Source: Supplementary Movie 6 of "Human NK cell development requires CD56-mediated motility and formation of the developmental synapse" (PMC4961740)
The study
The authors use live confocal microscopy to film human natural killer (NK) cells in contact with EL08.1D2, a mouse stromal cell line that supports NK cell development in culture, and test what the surface protein CD56 (NCAM-140) does in this setting.

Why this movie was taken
It is the knockout half of a pair; Supplementary Movie 5 shows parental NK92 cells. Here NK92, a human NK cell line, had CD56 deleted with CRISPR-Cas9 and was placed on EL08.1D2 stromal cells. Single grey panel, apparently transmitted light, with no fluorescent marker visible. The black mark that starts as a dot on one cell is the overlaid track of that cell's position, not a stain. Other cells in the field are not labelled by type. 120 frames, one every 30 s; the printed clock (minutes:seconds) runs from 00:00 to 59:30. The scale bar has no printed value; it is probably 10 µm, as in the matching figure.

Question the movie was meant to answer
How do NK92 cells lacking CD56 behave on stromal cells over about one hour, in position, shape and attachment?

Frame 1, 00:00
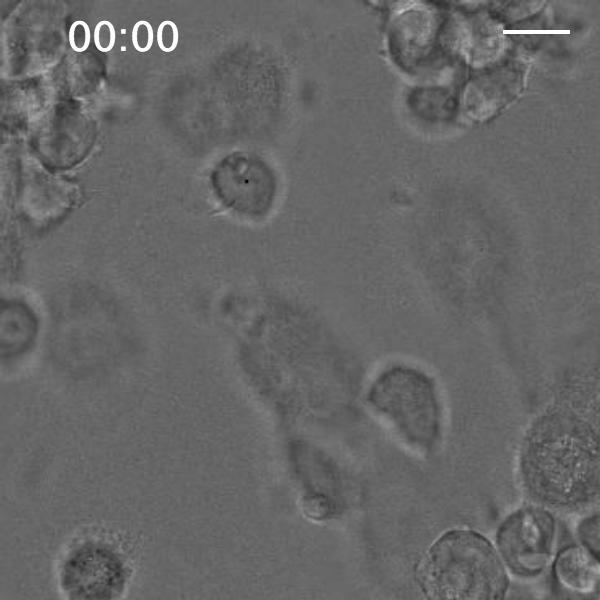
This co-culture pairs human NK92 cells, a lymphocyte line, with mouse EL08.1D2 stromal cells, which supply adhesive surfaces and developmental signals. In other work, NK cells crawl over such stroma in an amoeboid way: actin pushes out a front, myosin contracts the rear, and short-lived adhesions give traction. CD56 (NCAM-140) is an immunoglobulin-family adhesion molecule. In neurons it binds partners on neighbouring cells and signals through kinases such as Fyn and FAK to the cytoskeleton. Here it has been deleted, so the experiment asks whether NK cells can still polarise, move and turn over their attachments without it, while integrins and other receptors presumably remain.

At the start, the tracked cell is compact and nearly round, about 10 µm across if the bar is 10 µm, with a few fine spikes on one flank, possibly filopodia or retraction fibres, and no clear front or tail. A nearby single cell, probably also NK92, is wedge-shaped with a tapered end, so asymmetry is not abolished throughout the population, if that identity is right. Other rounded cells sit in clumps, as NK92 commonly grow. The broad, faint bodies are probably stromal cells lying outside the focal plane. A single frame cannot show whether any cell is migrating or how firmly it is attached.

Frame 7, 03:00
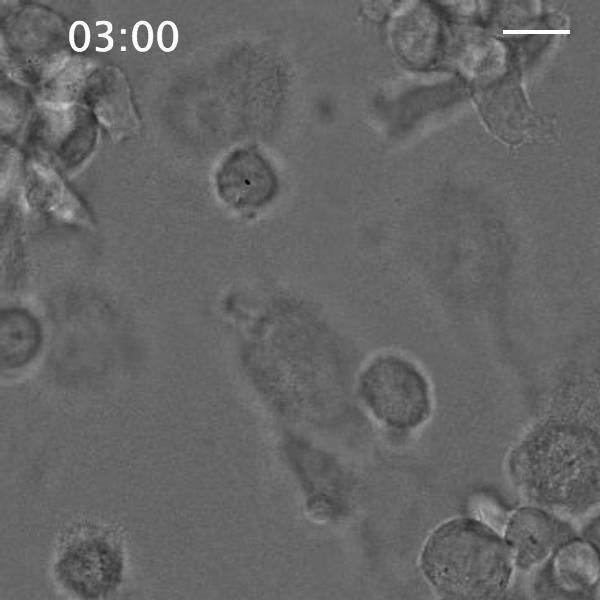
The tracked knockout cell keeps its cortex active but does not turn that activity into travel. Over three minutes its centre shifts well under 1 µm (if the bar is 10 µm), while short spikes and small bulges appear and vanish on different flanks, including a brief pointed tip at 02:30. Actin is probably still pushing the membrane out, but no one site lasts long enough to become a front; weak traction or firm anchorage underneath could also hold it in place.

The wedge-shaped neighbour narrows into a necked tail by 01:00–01:30, then draws it in and is nearly round by 03:00, having shifted only about 2–3 µm toward the end opposite the tail. Rear contraction, probably myosin-driven, therefore seems intact, but its polarity was lost.

Cells at the edges of the upper clumps extend broad, thin protrusions that reshape within 30 s, and two elongate outward. If these are also NK92, losing CD56 does not abolish protrusion.

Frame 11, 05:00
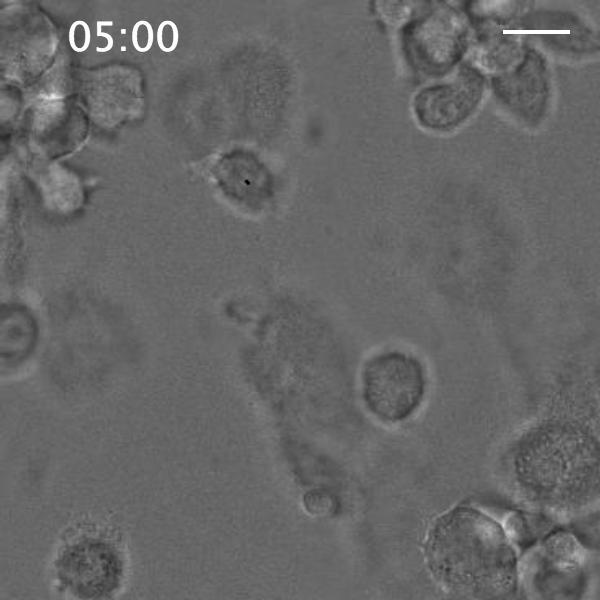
The tracked knockout cell now keeps one protrusive site going, though the site does not yet pull the cell along. Small spikes appear on the flank facing the neighbouring clump at 04:00, become a ruffled patch at 04:30, and by 05:00 form a pointed extension about 4–5 µm long if the bar is 10 µm. The body elongates slightly, but its centre barely moves. Sustained local actin assembly probably drives this, which softens my earlier view that no site persists. Whether it is an incipient front or an exploratory probe is unclear; lack of traction or continued anchorage could each explain why the body stays put.

The former wedge-shaped neighbour stays round and in place, so it has not repolarised.

In the clumps, one cell's broad lamella keeps refolding within 30 s. The two cells that had reached outward shorten into blunter lobes by 05:00, still joined to their clump. If these are NK92, protrusion and retraction both work without CD56, but have not produced escape from the clump.

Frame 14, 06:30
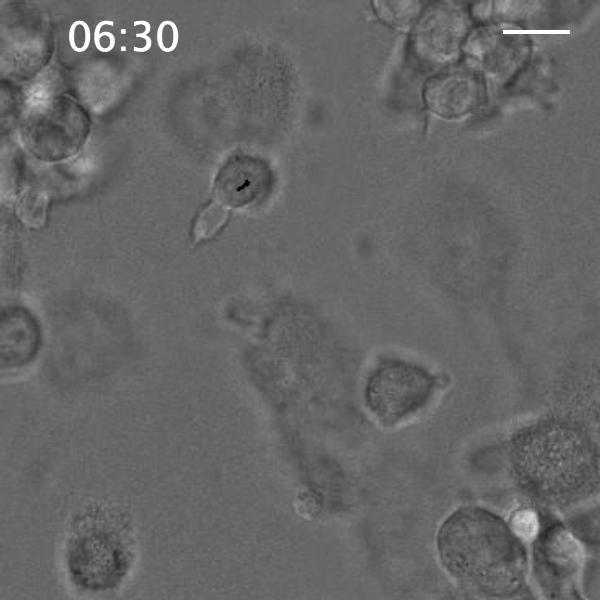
The tracked knockout cell commits its cortex to one large protrusion, but the body does not follow. The pointed extension seen at 05:00 proved to be an exploratory probe rather than a front: by 05:30 it had withdrawn or swept round the flank. A thin sheet spreads next to it, broadens by 06:00, then narrows by 06:30 into a leaf-shaped process about 7 µm long with a constricted neck. Branched actin probably drove the sheet, with contraction or folding shaping the neck. The body rounds up and shifts well under 1 µm, so the longer track step partly reflects the protrusion pulling the measured centre outward. Poor grip at the tip or continued anchorage of the body could explain this.

The round neighbour breaks symmetry again, growing a corner from 05:30 and a small knob on another side by 06:30, so its rounding was reversible.

At the clump edges, probable NK92 cells turn smooth lobes into ragged, spiky sheets, yet none leaves.

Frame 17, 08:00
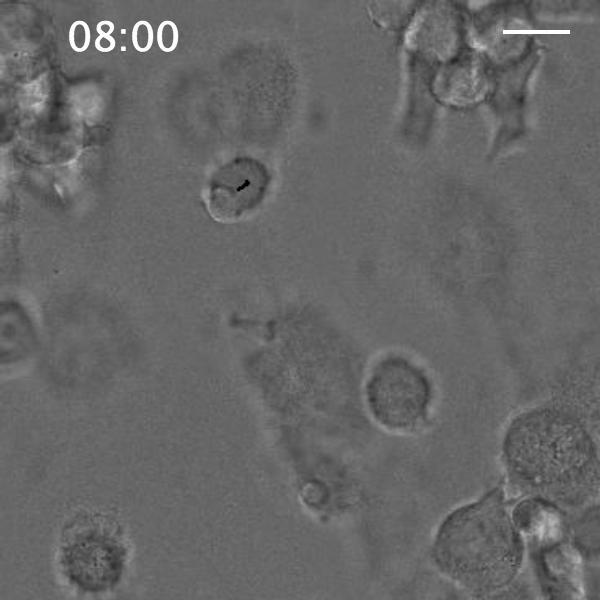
The tracked knockout cell abandons its large protrusion, taking it back without drawing the body after it. The leaf-shaped process first swings about 4–5 µm sideways at its tip by 07:00, then becomes a shorter triangle by 07:30 and collapses into a rounded lobe against the body by 08:00. A tip that sweeps so freely is probably poorly anchored, which favours weak grip at the front over a firm front pulling against a stuck body, though the body may still be anchored too. Cortical contraction, loss of actin support or folding over the cell could each produce the collapse. The cell centre again shifts by only about 1 µm or less.

The round neighbour repeats the cycle: its knob merges into a pointed corner at 07:00, and it is nearly round again by 08:00.

In one clump, probable NK92 cells extend two long, broad sheets on either side of a rounded cell. Large protrusions therefore still form without CD56, if these are knockout cells, yet their bodies stay in the clump.

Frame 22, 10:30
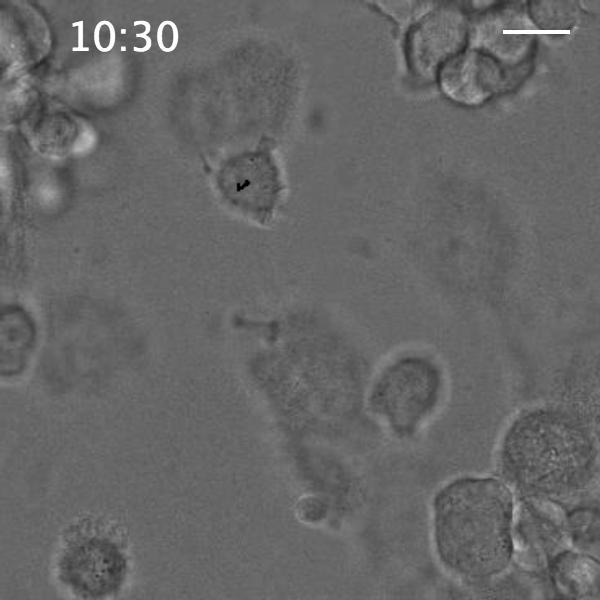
The tracked knockout cell takes back its failed protrusion and then pushes out at several sites at once, so it still has no single front. The folded lobe is absorbed by 09:30, leaving a nearly round cell. A spike then appears on the opposite flank and becomes a pointed corner by 10:00, and by 10:30 short projections stand on at least three sides. Actin assembly is probably competing between sites, though some spikes could be attached fibres under tension. The centre shifts only about 1–2 µm, partly because the lobe is gone.

The round neighbour repolarises into a tapered, knobbed shape, moving about 1 µm away from its tip.

Probable NK92 cells in the upper clump withdraw both long sheets by 10:30, and another clump extends and retracts a lobe within about two minutes. A large cell in the lower clump, of uncertain type, does better: its pointed protrusion broadens into the body, which shifts about 2 µm that way while keeping contact with its neighbours.

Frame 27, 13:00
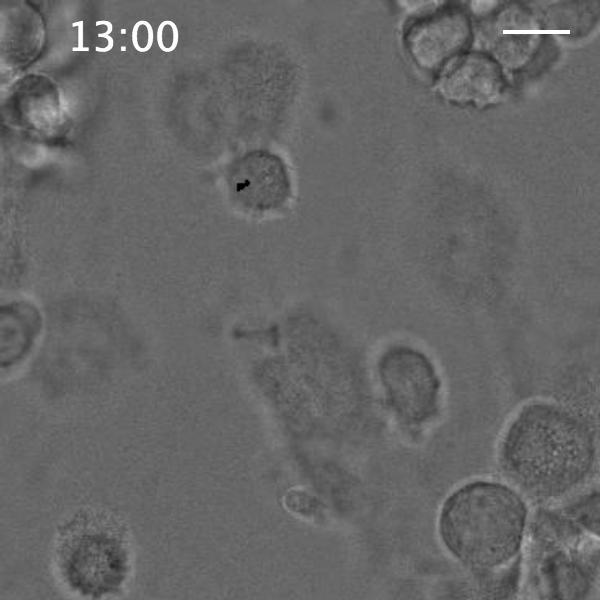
The tracked knockout cell resolves its competing protrusions by withdrawing them, again without choosing a front. Its corners shrink by 11:30, and by 13:00 the body is nearly round, 1–2 µm away from the flank facing the upper clump. That flank keeps changing, with a small knob at 11:00, a pointed extension at 12:00 and only faint threads at 13:00. These could be trailing attachments still resisting the cortex as it rounds, or short-lived probes; the small shift may be recoil rather than crawling.

The smaller neighbour holds its polarity longer than before. It elongates, and its smooth end advances about 1.5 µm while the opposite tip stays knobbed and barely moves, like a tail that is slow to release.

The large cell in the lower clump rounds up yet keeps the ground it gained. Its front edge eases back by less than 1 µm while its rear edge draws in about 2 µm, and its centre moves 1–2 µm toward its neighbours. Contraction therefore completes a small step here, perhaps because contact with other cells gives it grip. In the upper clump, a probable NK92 cell extends a pointed process by 11:30, broadens it, then largely withdraws it by 13:00.

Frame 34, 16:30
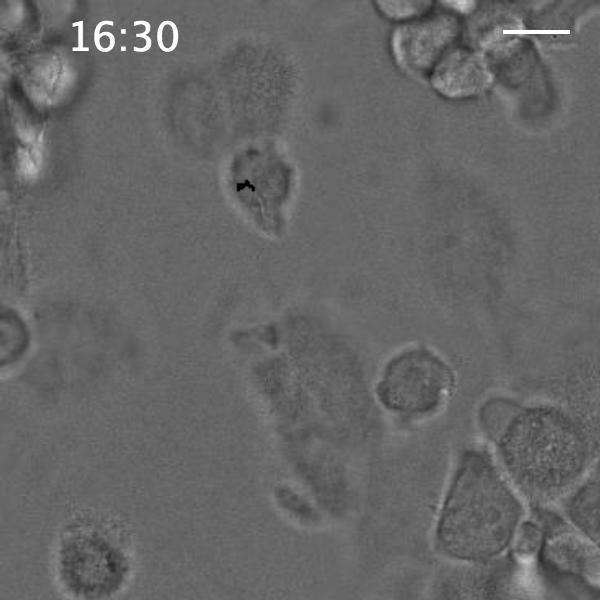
The tracked knockout cell regains an axis, now by stretching along it. Its faint flank threads disappear by about 14:00–15:00 without visible recoil, so they were not holding the body under much tension. Small spikes then gather on the flank facing away from the faint upper body, and by 16:30 the cell is a teardrop reaching 3–4 µm farther that way (if the bar is 10 µm). The opposite end stays put, so the centre moves only about 1 µm. The taper could be a new front or a tail; its later movement will tell.

The smaller neighbour loses its axis instead: pointed at both ends at 15:00, it pulls in its tail and is nearly round by 16:30, with no net advance.

In the lower clump, the large cell wedges a pointed end about 5 µm along its neighbour, which shows a smooth lobe, perhaps a bleb. An upper-clump cell extends a broad finger but stays attached. Contacts therefore remodel without separation in these two clumps.

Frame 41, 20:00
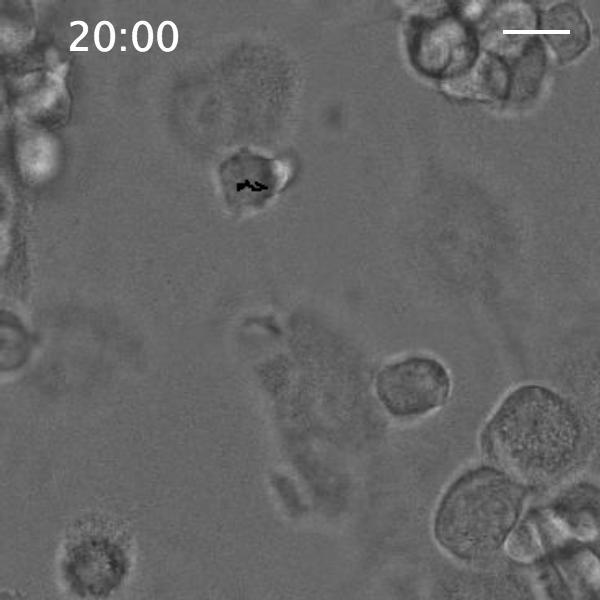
The tracked knockout cell dismantles the axis it had just built, which answers the question left at 16:30: the taper served as neither a lasting front nor a trailing tail. It stays out, blunt-tipped, until about 17:30, then shortens without drawing the body along. By 19:00 a new process rises from another flank, and by 20:00 it has shortened into a folded lobe. The body ends about 2 µm back, away from the new lobe, so protrusion sites are probably replaced before traction builds, although anchorage could also limit travel.

The small neighbour rounds smoothly by 18:00 and stays in place, becoming only slightly oval.

In the lower clump, the smooth lobe swells until about 17:30, clear of granules, then is absorbed by 19:30 as the granular body shifts 2–3 µm toward it. This supports a pressure-driven bleb, possibly aiding the shift. The wedged cell withdraws its point and rounds. Upper-clump cells also retract their sheets and finger, still attached.

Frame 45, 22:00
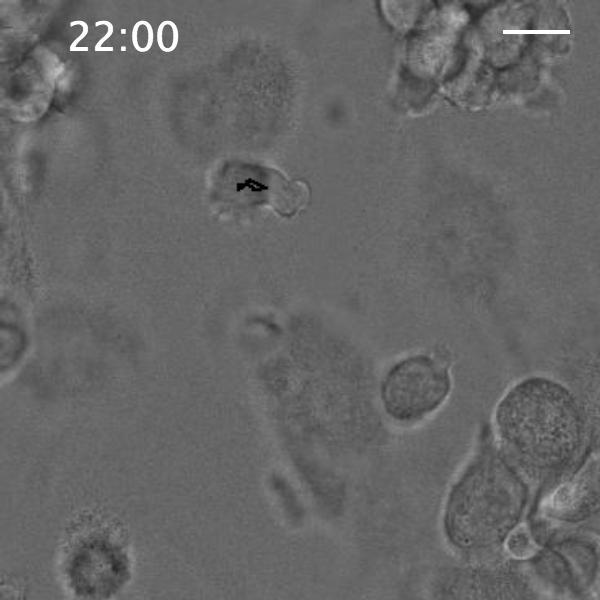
The tracked knockout cell takes back one protrusion and builds another on the same flank, so it can reuse a site without turning it into a working front. The folded lobe lies against the body by 20:30, leaving only a small ruffle at 21:00. A thin pointed sheet spreads out by 21:30, and by 22:00 it is a smooth, rounded lobe about 6 µm long with a narrow neck. Actin assembly probably drove the sheet; folding, contraction at the neck or bleb-like swelling could explain its rounding. The body moves about 1 µm or less, slightly away from the lobe, so weak grip and anchorage both remain possible.

The small neighbour rounds up in place, then grows a tiny spike at one corner.

In the lower clump, a large cell pushes a tapered tip along its neighbour by 21:30, becoming teardrop-shaped but remaining in contact. Probable NK92 cells in the upper clump spread ragged sheets again, with no clear escape.

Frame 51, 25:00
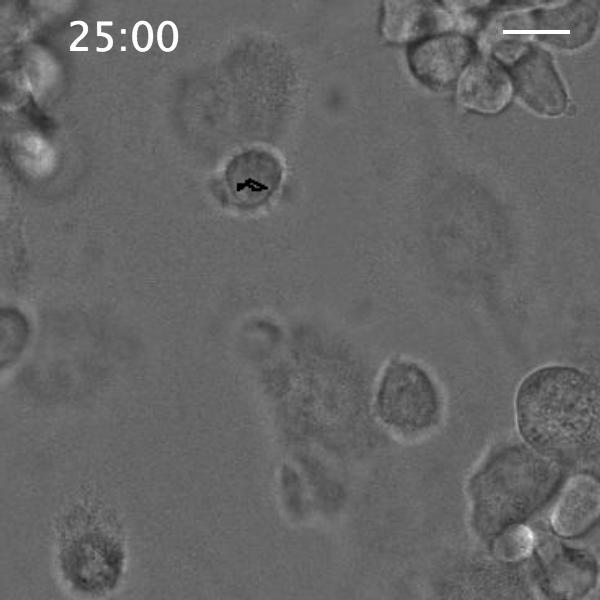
The tracked knockout cell extends its farthest-reaching process so far, then loses it without being carried forward. The lobe seen at 22:00 reopens into a thin sheet and reaches about 9–10 µm by 23:00 (if the bar is 10 µm), so it was still usable membrane rather than a finished bleb. The body rounds while the process tapers at 24:00, and only a trace remains at 24:30. Meanwhile, from 22:30 a second, blurred extension stands on the opposite flank and outlasts the long process, still there at 25:00. It could be an attached foot that holds the body back, or a rival protrusion lying at another height. Rising cortical tension probably retracts the long process; the body ends only 1–2 µm off to the side, so a weak grip at the tip or anchorage at the other end would both fit.

The small neighbour extends a branched spike at 22:30, withdraws it by 23:30, then forms a corner elsewhere.

In the lower clump, the teardrop cell's tip broadens into its body by 23:30. The cell then flattens against its round neighbour as both shift 3–4 µm the same way, perhaps by pushing or shared traction.

Upper-clump cells smooth and round; one elongates outward, still attached. Beside the other upper clump, a bright, rounded body emerges by 25:00, possibly a lobe or a departing cell.

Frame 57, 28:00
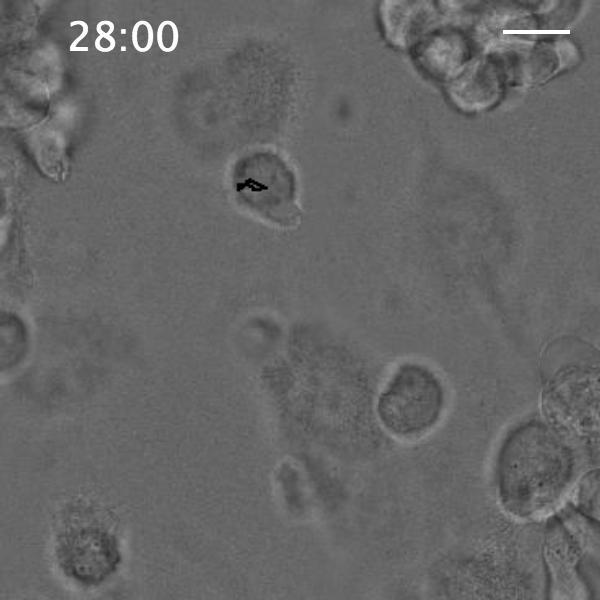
The tracked knockout cell repeats its extend-and-withdraw cycle, and this time the active site travels around the cell. By 25:30 a broad lobe fills the flank opposite the one that lost the long process, where the blurred extension stood at 25:00. That extension was therefore at least partly a protrusion able to grow, though it may also have been attached. A spike appears at the lobe's edge at 26:00, and by 27:00 a tapered process extends about 6–7 µm beyond the body (if the bar is 10 µm). It sweeps on toward the earlier process's flank and by 28:00 has shortened to a blunt lobe. The body shifts only about 2 µm, partly in the direction of the sweep, so polarity probably drifts faster than traction can build.

The small neighbour loses its corner and rounds up in place, keeping a slight dent on one side.

In the lower clump, the large round cell swells a smooth, granule-free lobe from about 27:00, probably another pressure-driven bleb, while its flattened neighbour becomes oval and moves about 3–4 µm with it.

The rounded body left uncertain at 25:00 becomes a tapered, spiky projection still joined to its clump, so departure is not supported so far.

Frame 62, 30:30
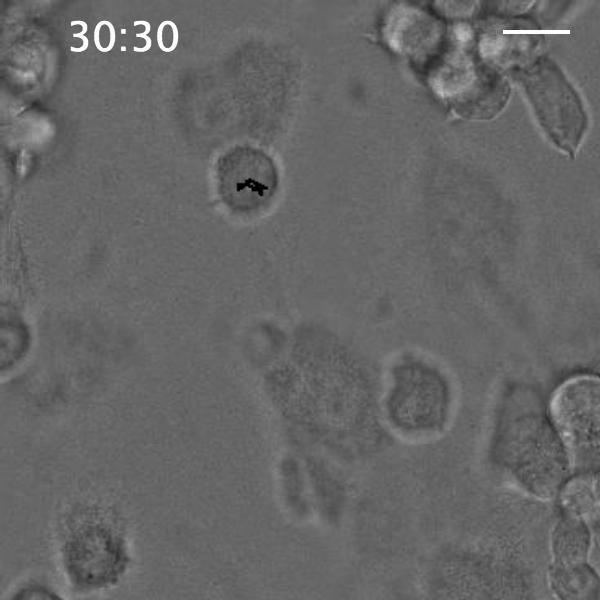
The tracked knockout cell shuts down its lobe and rounds up again, for the moment with no dominant protrusion. The lobe is mostly absorbed by 28:30; small spikes then flicker on other flanks until 30:30. The centre ends 2–3 µm away from the withdrawn lobe (if the bar is 10 µm), so the shift is probably recoil and reshaping rather than crawling behind a front.

The small neighbour keeps its dent and becomes angular, moving about 1 µm.

An upper-clump cell, probably NK92, contrasts with both: from 29:00 it extends steadily, and by 30:30 it is a granular spindle about 15 µm long, still joined by a narrow neck. Its body, not just a sheet, has moved outward, so lasting polarity is possible here if it too lacks CD56. The other upper clump's spiky projection largely retracts without leaving.

In the lower clump, granular cytoplasm fills the clear lobe by 29:00, again fitting a bleb, and the adjacent cell spreads rapidly along its neighbour by 30:30.

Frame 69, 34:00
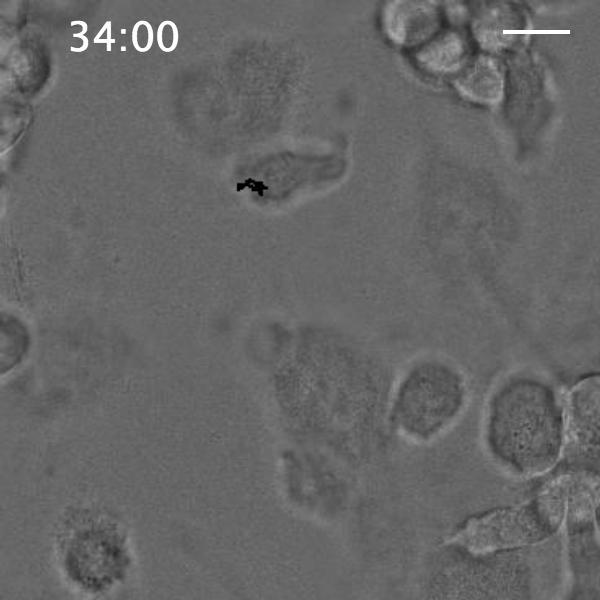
The tracked knockout cell at last couples a protrusion to movement of its body, which it had not clearly done before. It stays round until 31:30 with a spike forming on one upper flank. After 32:00 the spike becomes a thick process, and granular cytoplasm flows in behind it. By 33:30 the cell is about 17 µm long (if the bar is 10 µm), its front roughly 10 µm farther out and its rear drawn in about 3 µm. Actin assembly and rear contraction are probably now aligned, with enough grip to pull the rear. Losing CD56 therefore does not rule out polarised movement, although advance pauses by 34:00 and the track does not follow this shift.

The small neighbour rounds, then forms a short taper, its body moving about 2 µm away from that tip.

The upper-clump spindle blunts and swings back without leaving. In the lower clump, the spread cell rounds up by 32:00, while another cell extends and pivots outward, still joined by a neck.

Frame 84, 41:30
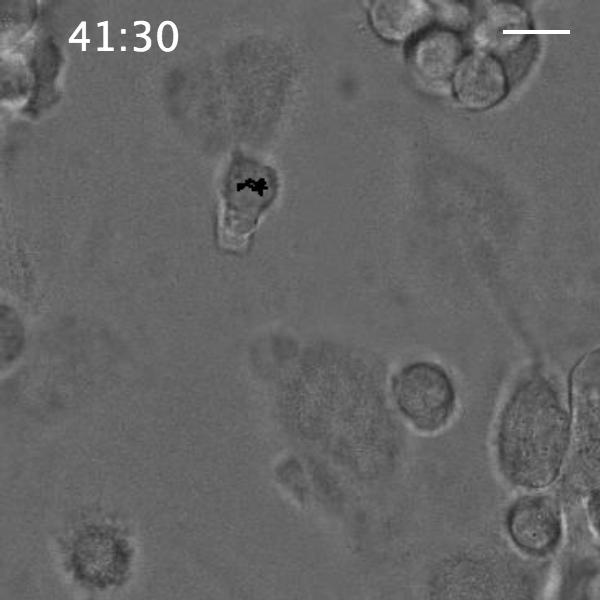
The tracked knockout cell gives back the advance it had just made, so its alignment of protrusion and body movement was temporary. It retracts the thick process from 35:00 and is compact by 36:30–37:00, back near its earlier position. As it shortens, a blurred lobe remains at its rear at 36:00–36:30, and by 37:00 the cell has rounded over that place. Cortical contraction probably pulled it toward attachments that were never fully released, although one focal plane cannot show them. Fine threads then appear on another flank by 38:00. By 40:00–40:30 a tapered process lies roughly at right angles to the old one, granular cytoplasm has entered it, and the cell is about 18–19 µm long (if the bar is 10 µm). It shortens and blunts by 41:30, while the rear edge has drawn in by only 1–2 µm. The cell can therefore rebuild polarity in a new direction, but not hold it.

The small neighbour turns oval, is briefly notched, then rounds up in place.

In the lower clump, the pivoted cell narrows to a waist between two lobes, resembling cytoplasm squeezed through a neck, but by 41:30 what is probably the same cell is round against the clump. The large cell above it elongates along its neighbour. The outward upper-clump cell also tucks back without leaving.

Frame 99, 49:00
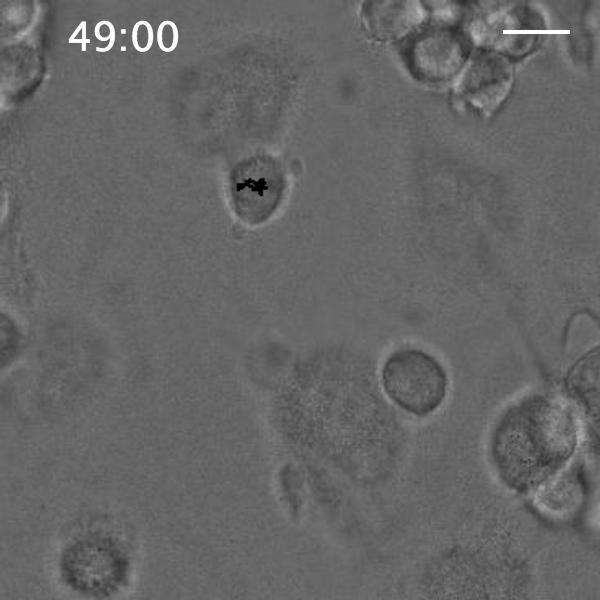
The tracked knockout cell dismantles its second axis and returns to multi-sided probing without travel. Its process narrows to a point by 43:00 and is gone by 44:00, leaving ruffles and short spikes on several flanks. These dwindle by 46:30, and at 49:00 the cell is egg-shaped with a small knob. Cortical contraction probably outcompetes local actin assembly again; the body has shifted only about 1 µm (if the bar is 10 µm), and it remains near its starting place.

The small neighbour forms a brief knob facing the faint, probably stromal body, then a corner elsewhere, and rounds by 48:00 with about 2–3 µm of drift.

In the lower clump, the large cell shortens and rounds while the cell beneath it stretches. From 46:30 a pale, rounded profile overlaps the large cell, probably a neighbour sliding over or under it; one focal plane cannot exclude engulfment. A smooth, clear lobe, probably a bleb, swells from another clump cell by 49:00.

An upper-clump cell extends a ragged process by 46:30 and partly withdraws it, still attached.

